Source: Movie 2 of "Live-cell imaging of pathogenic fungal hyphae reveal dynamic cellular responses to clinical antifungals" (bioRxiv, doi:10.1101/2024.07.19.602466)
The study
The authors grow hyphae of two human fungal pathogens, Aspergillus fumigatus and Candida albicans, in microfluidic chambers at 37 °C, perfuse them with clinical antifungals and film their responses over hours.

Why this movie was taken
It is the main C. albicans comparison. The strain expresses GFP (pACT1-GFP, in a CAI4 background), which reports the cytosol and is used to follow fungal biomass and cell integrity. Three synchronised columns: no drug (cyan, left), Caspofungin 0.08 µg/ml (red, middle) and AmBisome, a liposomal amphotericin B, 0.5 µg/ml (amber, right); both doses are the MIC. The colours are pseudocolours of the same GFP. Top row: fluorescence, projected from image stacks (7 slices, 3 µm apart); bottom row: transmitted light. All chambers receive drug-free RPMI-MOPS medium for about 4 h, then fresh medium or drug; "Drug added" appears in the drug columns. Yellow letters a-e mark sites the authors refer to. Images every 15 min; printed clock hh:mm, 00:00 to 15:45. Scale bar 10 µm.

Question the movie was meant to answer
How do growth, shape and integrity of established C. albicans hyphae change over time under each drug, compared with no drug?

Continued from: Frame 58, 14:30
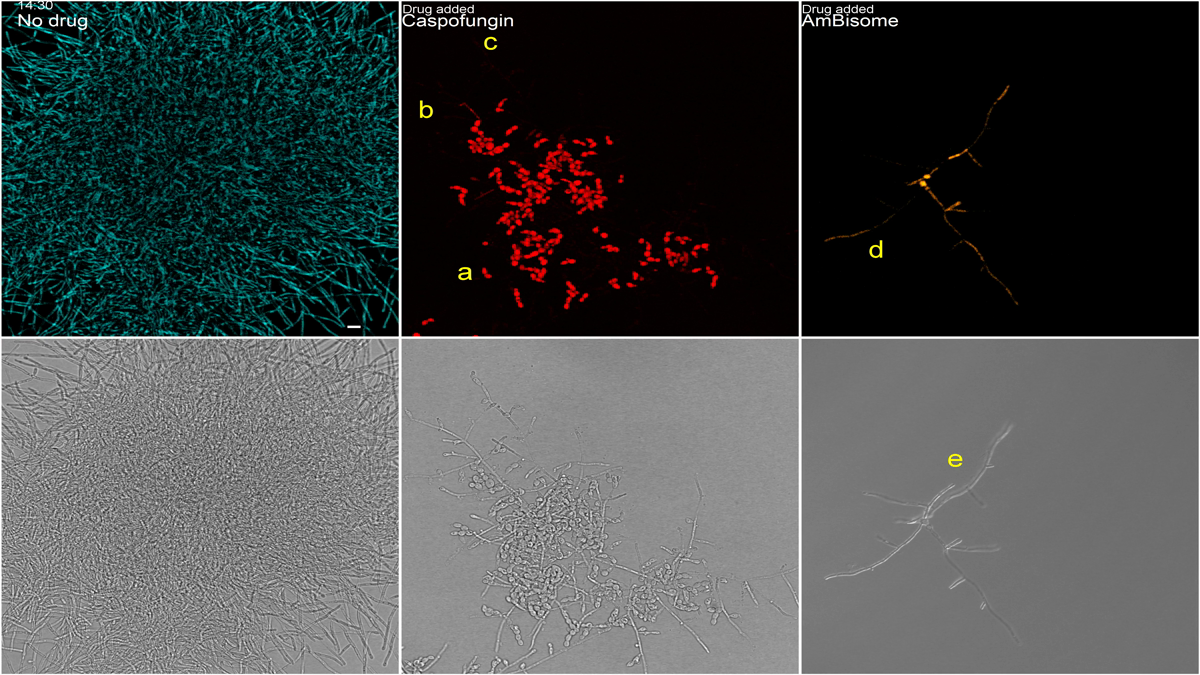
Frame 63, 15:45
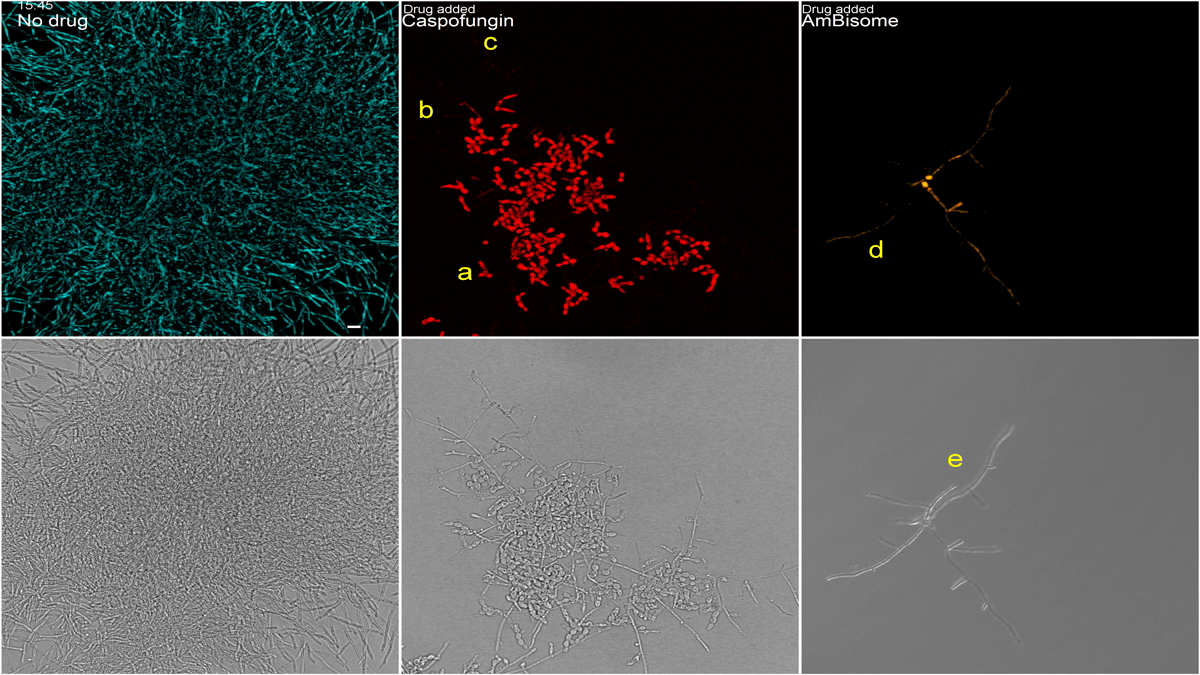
The caspofungin-exposed survivors now expand clearly, gaining about a quarter in GFP-filled area, nearly five hours after the return to drug-free medium shown in Movie S5. Bulbs along the lower edge add GFP-filled lobes, the right-hand group thickens, and few bulbs disappear. Polarity is also returning: near b, one small chain extends two slender arms that each gain about 9-10 µm in 75 minutes (roughly 8 µm/h, about a third of the early hyphal rate), and cells on the left flank and around several clusters send out narrower, pointed outgrowths. At about 2-2.5 µm the arms are roughly half as wide as the bulbs, so new wall can again be confined to a tip. Renewed glucan synthesis after drug removal is the simplest guess. This is elongated, pseudohypha-like growth rather than a restored mycelium. The inner half of the old filament beside b still holds faint signal.

AmBisome hyphae show no regrowth. GFP dims further near d and in the once-bright segment of the upper hypha, while walls persist and mother cells stay brightest. This fits slow cytosolic failure, though GFP alone cannot establish death.

Untreated hyphae fill more edge space while interior GFP becomes sparser, probably through vacuolation or crowding. Thus caspofungin exposure leaves misshapen survivors after patchy lysis that regrow slowly, whereas AmBisome imposes rapid, sustained arrest.

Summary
*C. albicans* hyphae grow by adding wall and membrane at their tips, while older vacuolated compartments branch. Cytosolic GFP shows which compartments keep their contents. From 00:00 to about 04:00, most tips extended at roughly 20-30 µm/h and all three colonies began branching. One untreated apical compartment lost GFP between 03:00 and 04:00, so isolated loss occurs without drug. Untreated hyphae then rebranched into a mycelium that nearly filled the field by 12:30.

AmBisome almost stopped extension by 04:15, with GFP beading along the hyphae. Known ergosterol binding and ion leakage probably explain this. Total GFP fell by about 30% in two hours, held nearly steady until about 09:00, then declined to about a fifth of its 04:15 level, without regrowth, inside persisting walls. From 06:30 a small body bulged from one wall beside e.

Caspofungin acted later. Hyphae still extended at 06:15, young branches swelled from about 07:15, and from 08:00-08:15 individual compartments lost GFP abruptly, leaving empty outlines. This fits turgor rupturing glucan-poor walls, with septa limiting the damage, although rupture itself was not resolved. Some bulbs were already budding by 10:45. The authors' Movie S5 shows this colony back in drug-free medium from 11:00; afterwards budding clusters spread, total GFP-filled area rose from about 13:15, and slender outgrowths appeared by 15:45.

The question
Untreated hyphae kept a slender, branching form and expanded until the field limited measurement. Caspofungin allowed about three hours of near-normal growth, then caused swelling, patchy loss of integrity and budding of misshapen survivors (04:15, 08:15, 09:30, 10:45); the later regrowth (12:30 to 15:45) follows drug removal and is not growth under drug. AmBisome stopped extension and branching almost at once while outlines stayed largely unchanged, and cytosolic signal declined in two phases (04:15 to 15:45).

The movie answers clearly for growth and shape, but partly for integrity. Fading GFP cannot separate leakage from degradation, quenching or bleaching, and retained GFP does not prove viability. With one colony per condition and unequal colony sizes at treatment, the rates and survival cannot be generalised.

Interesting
First, caspofungin bulbs bud under drug, yet slender, polarised outgrowths appear only about four hours after washout. Chitin-rich walls could sustain budding (PMC2271054) while renewed glucan synthesis slowly restores tip growth. The order is clear; the mechanism is a guess. A denser colony kept in drug (Movie S4) still looks rounded at 14:00, but it differs in density and ends earlier. Calcofluor staining, chitin synthase inhibition, hyphal reporters and matched colonies with and without washout would test it.

Second, the compartment beside b darkens at 08:15, regains dim GFP by 08:30 and keeps it to 15:45, while neighbours empty for good. It may have leaked, resealed and refilled, or vacuoles may briefly have displaced its cytosol. The return is clear, but its cause is uncertain. Faster imaging with propidium iodide and a vacuolar membrane marker would help.

Third, beaded GFP in some AmBisome hyphae later becomes more continuous, even where signal had seemed lost, and in one distal stretch the granules vanish in transmitted light at the same time (08:30). Vacuolar membranes may fail, letting residual cytosol spread; refocusing or vacuole shrinkage could look similar. I have moderate confidence. A vacuolar membrane marker with a pH dye and finer z-stacks would distinguish these.

